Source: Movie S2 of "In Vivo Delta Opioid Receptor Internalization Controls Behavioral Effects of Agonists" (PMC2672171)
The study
The authors use knock-in mice in which the native delta opioid receptor is replaced by a functional receptor fused to eGFP (DOR-eGFP), expressed at physiological levels. They compare delta receptor agonists, asking where the receptor is located in neurons after treatment and how this relates to responses in inflammatory pain tests.

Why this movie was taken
It is part of the comparison of agonists (SNC80, ARM390, Met-enkephalin) in live cultured neurons. It shows a primary hippocampal neuron from newborn DOR-eGFP mice, imaged at 10 to 14 days in vitro, with 100 nM SNC80 added at time 0 and left in the bath throughout. Green is DOR-eGFP, the receptor itself; there is no other marker. Single panel, confocal, 63x objective with 4x zoom, 37°C. Recording covers 60 min with increasing intervals between images, so frames are not evenly spaced in time. No clock or scale bar is visible in the frames supplied.

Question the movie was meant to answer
Does the distribution of the receptor in the neuron change after SNC80 is added, and if so how, where and when?

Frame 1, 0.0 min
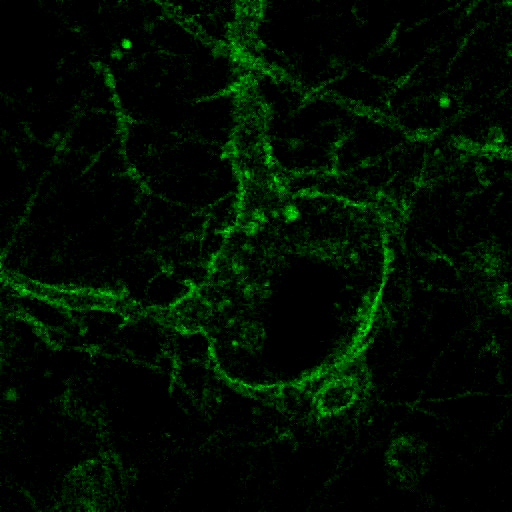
The neuron is holding most of its visible delta receptors at the cell surface, where an opioid arriving from outside can bind them. DOR-eGFP traces a nearly continuous rim around the soma and runs as paired edges along the thick dendrite and the process on the opposite flank, as expected of a membrane protein cut in optical section. The nucleus excludes it and stays dark. Finer neurites crossing the field carry receptor too, some probably from neighbouring cells.

A smaller pool already lies inside: faint, grainy cytoplasmic signal and a few brighter bodies clustered at the base of the main dendrite. These could be receptors in the Golgi or transport carriers, or in endosomes or lysosomes after constitutive turnover; with no second marker, the frame cannot separate them.

The delta receptor is a Gi/o-coupled receptor that, when activated, generally lowers cAMP, opens potassium channels and inhibits calcium channels. In other work, strong agonists also drive GRK phosphorylation and arrestin binding, which deliver receptors to clathrin-coated pits. SNC80 has only just been added, so this is effectively the baseline. The test is whether the surface rim thins while receptor-bearing vesicles accumulate inside, and whether soma and dendrites respond alike.

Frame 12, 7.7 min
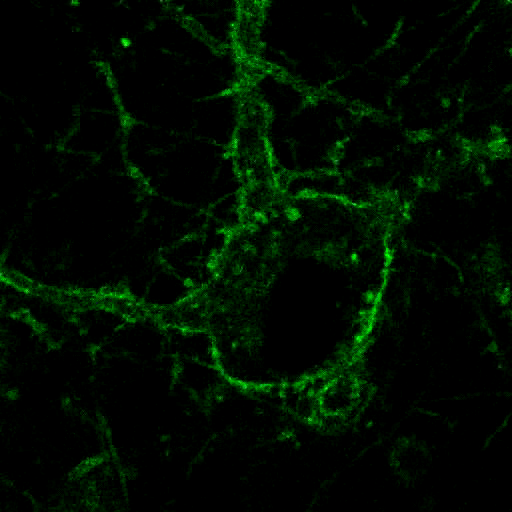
The neuron still keeps most of its visible delta receptors on the surface, but the somatic membrane shows the first hints that SNC80-bound receptors are being gathered and taken in. The rim is largely intact yet has become more uneven and beaded, and by now small DOR-eGFP bodies sit just beneath it along the nuclear flank of the soma. A bright spot beside the nucleus, absent in the first minutes, appears at about 4 min and stays.

The timing fits activated receptors being phosphorylated, bound by arrestin and clustered in clathrin-coated pits, with some probably already in early endosomes; neither step is resolved here. The focal plane shifts at about the same time, so some spots may be older vesicles brought into view.

The main dendrite keeps its receptor-lined edges, with no clear build-up of vesicles inside. The bodies at its base were present at baseline and should not be counted as a drug response.

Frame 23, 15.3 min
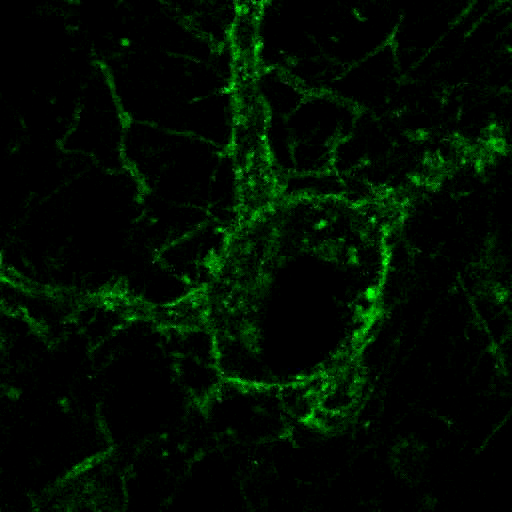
The neuron is now concentrating delta receptors into discrete bodies, at and just inside the membrane, in the dendrite as well as the soma, while much of the receptor remains on the surface. Along the nuclear flank, one of the small bodies under the rim turns into a much brighter cluster at about 12 min and persists, and the rim there turns lumpy. The main dendrite, little changed earlier, now has beaded edges and puncta within its shaft.

This fits continuing SNC80-driven endocytosis, with small carriers probably fusing into early endosomes. The evidence is still partial, because the section moves twice: between 11 and 12.6 min, when fine neurites change and the baseline bodies at the dendrite base fade from view, and again at 14 min, when the whole cell jumps slightly sideways. A bright receptor-bearing body between nucleus and dendrite base, only dim at 13.3 min, stands out with that second jump and is still there at 15.3 min, so it may be an older vesicle brought into the section. The flank cluster also brightens as the section first moves; its persistence argues against noise, but not against that shift. Clear loss of surface receptor is not yet established.

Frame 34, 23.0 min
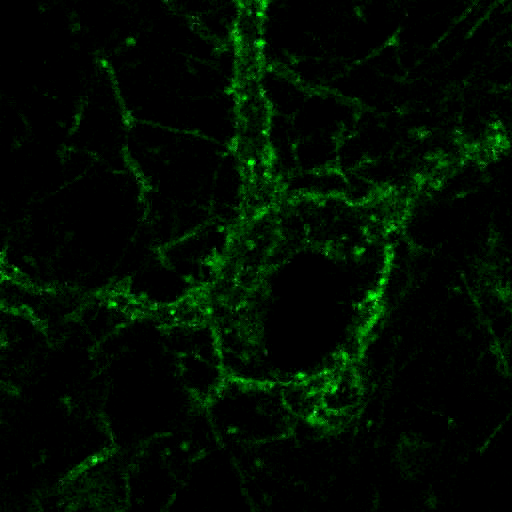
The neuron keeps sorting delta receptors into discrete bodies, and these now form at new sites. Puncta appear along the rim nearest the nucleus at the pole opposite the main dendrite by 19.5 min, and are still traceable at 23 min, though dimmer. In the side process opposite the nuclear flank, smooth receptor-lined edges give way to a more granular pattern with several bright spots; the main dendrite also carries bright spots along its edges and within its shaft. Dendrites are probably internalizing receptor locally rather than receiving it all from the soma.

One body beside the nucleus stays nearly in place throughout, as a slow-moving endosome might. The body seen between nucleus and dendrite base at 14 to 15 min is gone by about 16 min; it moved, dispersed or left the section.

The nuclear-flank clusters persist but look less bulky, perhaps because cargo moves inward or focus shifts. The somatic rim is uneven yet still largely traceable, so internalization is incomplete. Receptor signal over the soma is about the same as at 15 min, so what changes is mainly where the receptor sits, with no measurable loss of it.

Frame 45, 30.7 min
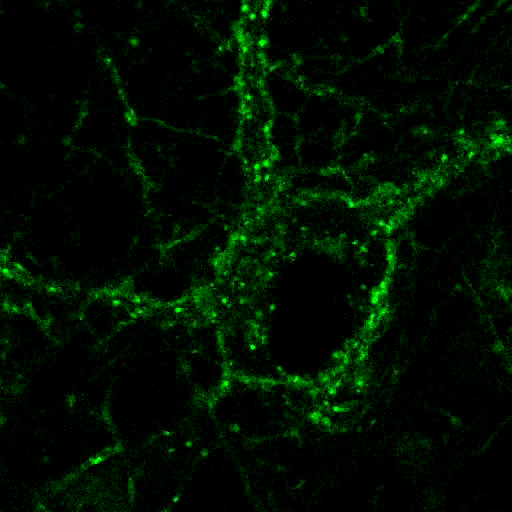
The neuron is now accumulating delta receptors deeper in the soma, and this is the clearest sign so far of an internal pool building up. At 23 min the cytoplasm between the nucleus and the dendrites held mostly faint, grainy receptor. From about 26.5 to 28 min discrete DOR-eGFP bodies stand out there, some against the nuclear edge, and by 30.7 min many small ones are scattered through it. Mean receptor signal in this cytoplasm rises by about a fifth, and by about a third in a patch at the nuclear edge facing the main dendrite, while the flank rim gains only about a tenth. Some bodies come and go within two or three minutes, but one at the nuclear edge, facing the side process, can be followed in place from about 24 to 29 min, so slow and mobile endosomes probably coexist.

The main dendrite also holds more separate bright bodies, including a group near its base. Another dendrite, leaving the soma where the nuclear flank meets the main-dendrite side, is by now clearly joined to the cell and carries puncta too; the section has moved into it.

Probably early endosomes are moving inward and fusing. In other work, internalized delta receptors are degraded in lysosomes (PMC7583997), but that fate is not shown here. The nuclear-flank rim stays bright and clustered, so substantial receptor remains at or near the surface.

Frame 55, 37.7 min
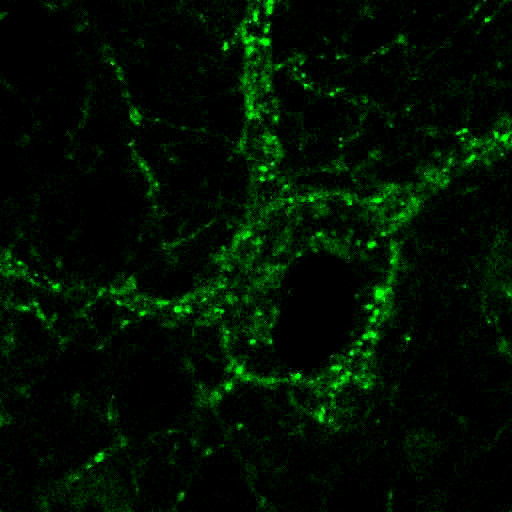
The neuron is now breaking up its receptor-rich border along the nuclear flank. A thick band at 30.7 min becomes, by 37.7 min, a thinner rim with a row of separate bodies just inside it, as expected if endocytosed receptors collect in endosomes beneath the membrane. The row is conspicuous at 34.2 min, less distinct at 35.6 min and clear again at 37.7 min, so focus and noise affect how many bodies can be counted. The largest cluster there persists throughout, perhaps a merged endosome or several packed together.

The dendrites make the same change. By about 33 to 36 min the main dendrite and the side process both hold many separate bright bodies, with less distinct paired edges, and the fine neurite beside the main dendrite changes from a fairly continuous line to a string of beads. A section grazing the dendrite's surface could contribute.

The deeper somatic pool keeps building. Individual bodies fade around 35.6 min and only partly return, but the receptor signal holds its new level in the cytoplasm and rises by about a third in the patch at the nuclear edge, while the flank rim stays about level. This fits receptor gathering near the nucleus, by inward endosome traffic or in the Golgi, though a drifting section could also bring more of this pool into view. Stretches of receptor-lined membrane still remain.

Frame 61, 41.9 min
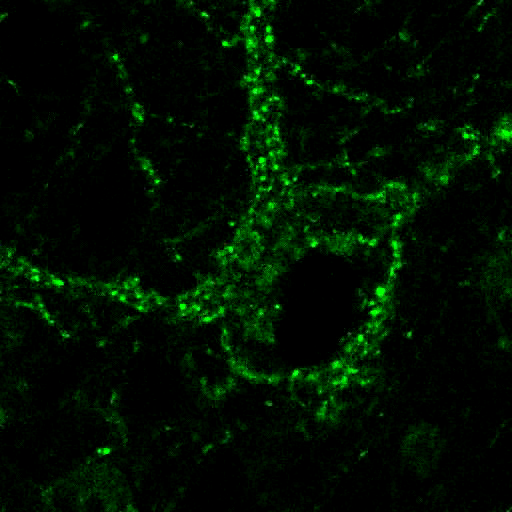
The neuron's dendrites keep the punctate receptor pattern they had already reached, while receptor goes on gathering beside the nucleus. In the main dendrite separate DOR-eGFP bodies fill the shaft down to its base, with edges hard to trace between them in its lower part; the side process, which already held puncta, shows larger, brighter ones where it joins the soma. The overall graininess of both processes is no greater than a few minutes before. The bodies far out along the main dendrite support local endocytosis into dendritic endosomes, though a section through the shaft's surface, showing membrane clusters, would look similar.

In the soma, bodies beside the nucleus, near the nuclear-flank rim, line up into a short, elongated structure from 39.8 to 41.2 min, then look more separate again. They may be endosomes touching or briefly tubulating.

The deeper somatic pool still grows: cytoplasm near the dendrite base and the patch at the nuclear edge brighten by nearly a fifth, while the flank rim dims slightly. Internalized receptor moving inward would explain this, but new receptor in the Golgi or a shifting section could too. The largest nuclear-flank cluster persists, and thin stretches of rim still hold receptor at the surface.

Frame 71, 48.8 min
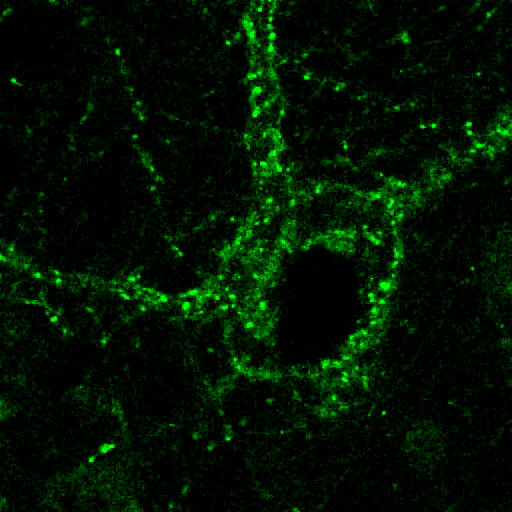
The neuron appears to be in a slow, sustained phase, its delta receptors still held in discrete bodies in soma and dendrites, with no wholesale return to a smooth surface. The clearest change is in the soma: the cytoplasm between nucleus and dendrites, mostly grainy at 43 to 44 min, shows separate bodies by 46.7 min, and a few bright ones near the nucleus remain at 48.8 min. Receptor signal in the cytoplasm facing the side process rises by more than a quarter over these minutes and in the nuclear-edge patch by about a tenth, while the flank rim gains little. From 47.4 min a second receptor-rich strand runs along the nuclear edge toward the side process. These may be endosomes gathering near the nucleus, or Golgi-associated receptor; the section is shifting, so part of the gain may be more of this pool coming into focus.

The main dendrite keeps puncta across its shaft, with parts of its paired edges traceable again at 47.4 to 48.8 min. Recycling is possible but not shown, since a shift of section would do the same.

The largest nuclear-flank cluster persists, while the rim at the pole opposite the main dendrite looks patchier, so surface receptor is reduced at most, not gone.

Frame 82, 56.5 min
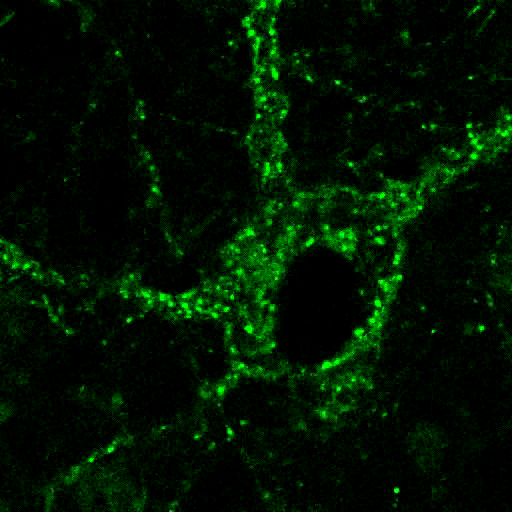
The neuron is holding a punctate receptor distribution nearly an hour into SNC80, and its perinuclear pool is still filling. The side process, where it joins the soma, stays packed with DOR-eGFP bodies, and the main dendrite carries them across its shaft beside remnants of edge.

Next to the nucleus, the patch facing the main dendrite persists in a stable position and, like the cytoplasm facing the side process, brightens by about a fifth from 48.8 min, while the flank rim changes little. The position suits Golgi or a settled endosomal-lysosomal cluster, so the gain need not all be internalized receptor, and drift of the section could add to it. Several bodies between this patch and the nuclear-flank rim stay in the same neighbourhood, as slow endosomes might. Another, on the dendrite side of the nucleus, stands out from 55 min, though a dimmer one lay there before.

The largest nuclear-flank cluster is less bulky and blends into its row of bodies, perhaps by dispersal or focus. Thin stretches of rim remain, so internalization still looks incomplete; without a lysosome marker, degradation cannot be judged.

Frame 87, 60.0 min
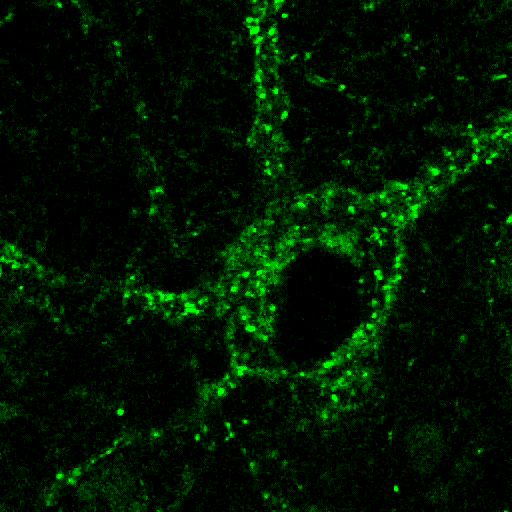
The neuron ends the hour with its delta receptors still largely in discrete bodies, which now look more separate in the cytoplasm, while remnants of surface rim persist. From about 58.6 min, individual bodies stand out between the nuclear edge and the nuclear-flank rim, as endosomes moving off the membrane might, though the section is also shifting. A group of bright bodies low beside the nucleus, on the side-process flank, stays nearly in place, like slow endosomes or lysosomes.

The compact patch at the nuclear edge persists with little change in brightness, its outline slightly softer at 60 min; the perinuclear pool has neither emptied nor returned to the rim. The main dendrite holds well-spaced bodies across its shaft, though its base is leaving the section, and the side process remains packed near the soma. The dendrite leaving the end of the nuclear flank, now well inside the section, is packed as well.

With SNC80 still present, nothing suggests recovery of the smooth surface. Overall, the movie supports gradual, incomplete internalization in soma and dendrites, beginning within about 15 minutes, with receptor then gathering near the nucleus; recycling and degradation remain unresolved.

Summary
The delta receptor is a Gi/o-coupled receptor that signals from the plasma membrane. In other work, strong agonists trigger its phosphorylation, arrestin binding and clathrin-mediated endocytosis. At 0 min this neuron held most visible DOR-eGFP in a nearly continuous rim around the soma and along dendrite edges, with a smaller internal pool already present. By about 8 min after SNC80 the somatic rim looked more beaded. By 15 min the neuron had gathered receptor into larger clusters at and just inside the nuclear-flank membrane, and puncta appeared in the main dendrite. By 33 to 38 min a row of separate bodies lay beneath a thinner rim, and the dendrites and fine neurites had become punctate or beaded; this pattern then changed little to 60 min. Meanwhile receptor gathered beside the nucleus: from about 25 min a patch at the nuclear edge brightened steadily, reaching about three times its early signal by 56 min, and the nearby cytoplasm more than doubled. Remnants of rim persisted, and the smooth surface never returned. Individual bodies came and went, partly because focus shifted.

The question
Yes, the distribution changes: receptor goes from a mainly smooth surface pattern to discrete bodies in soma, dendrites and fine neurites, and to a growing pool near the nucleus. Changes are suggestive at 7.7 min, clearer at 15.3 min and pronounced by about 35 min, and they persist to 60 min. Comparing 0.0 with 37.7 and 60.0 min shows this best. Because intervals lengthen during the recording, times taken from frame number run late, and the true onset is probably earlier than these labels.

The movie answers clearly that redistribution occurs, and partly how. Bodies inside the rim support endocytosis, but without surface or endosome markers some dendritic puncta could be membrane clusters. Loss of surface receptor is not established: the rim band becomes more uneven but keeps much of its average signal, which includes bodies just beneath it. Total signal rises, so bleaching does not explain the change; drift of the section, or a brightness change during recording, may exaggerate it. With one cell and no vehicle control here, attribution to SNC80 rests on timing and on companion movies. With 100 nM ARM390, similar imaging leaves the receptor in rim and dendrite edges, with no comparable spread of puncta, although the rim blurs as focus drifts; Met-enkephalin produces puncta and a perinuclear pool as SNC80 does.

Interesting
1. Fine neurites change from fairly continuous lines at 15.3 min to strings of puncta by 37.7 min. Receptor may be internalized locally, far from the soma. I am moderately sure of the pattern but not of its cause: varicosities or focus could contribute. Axon and dendrite markers, a membrane dye and dynamin inhibition would test this.

2. The receptor-rich patch at the nuclear edge is a faint band from the start and brightens from about 25 min to nearly the end, while the flank rim rises far less. It could be Golgi-resident new receptor, since delta receptors occupy the Golgi as well as the surface in neuronal cells (PMC8208814), or internalized receptor reaching late endosomes or lysosomes, where delta receptors are degraded (PMC7583997). I am fairly sure of the growth, less so of its origin; growth after the peripheral puncta favours internalized receptor. Golgi and LAMP1 markers, surface-labelled receptor and cycloheximide could separate these.

3. A small receptor-lined ring abuts the nuclear-flank soma at 0 min, becomes a tangled profile by 15.3 min and is punctate by 37.7 min. It may be a neighbouring process in cross-section that also internalizes receptor, or simply one leaving focus. My confidence is low. Z-stacks with a membrane or cell-fill dye, plus vehicle controls, would tell.

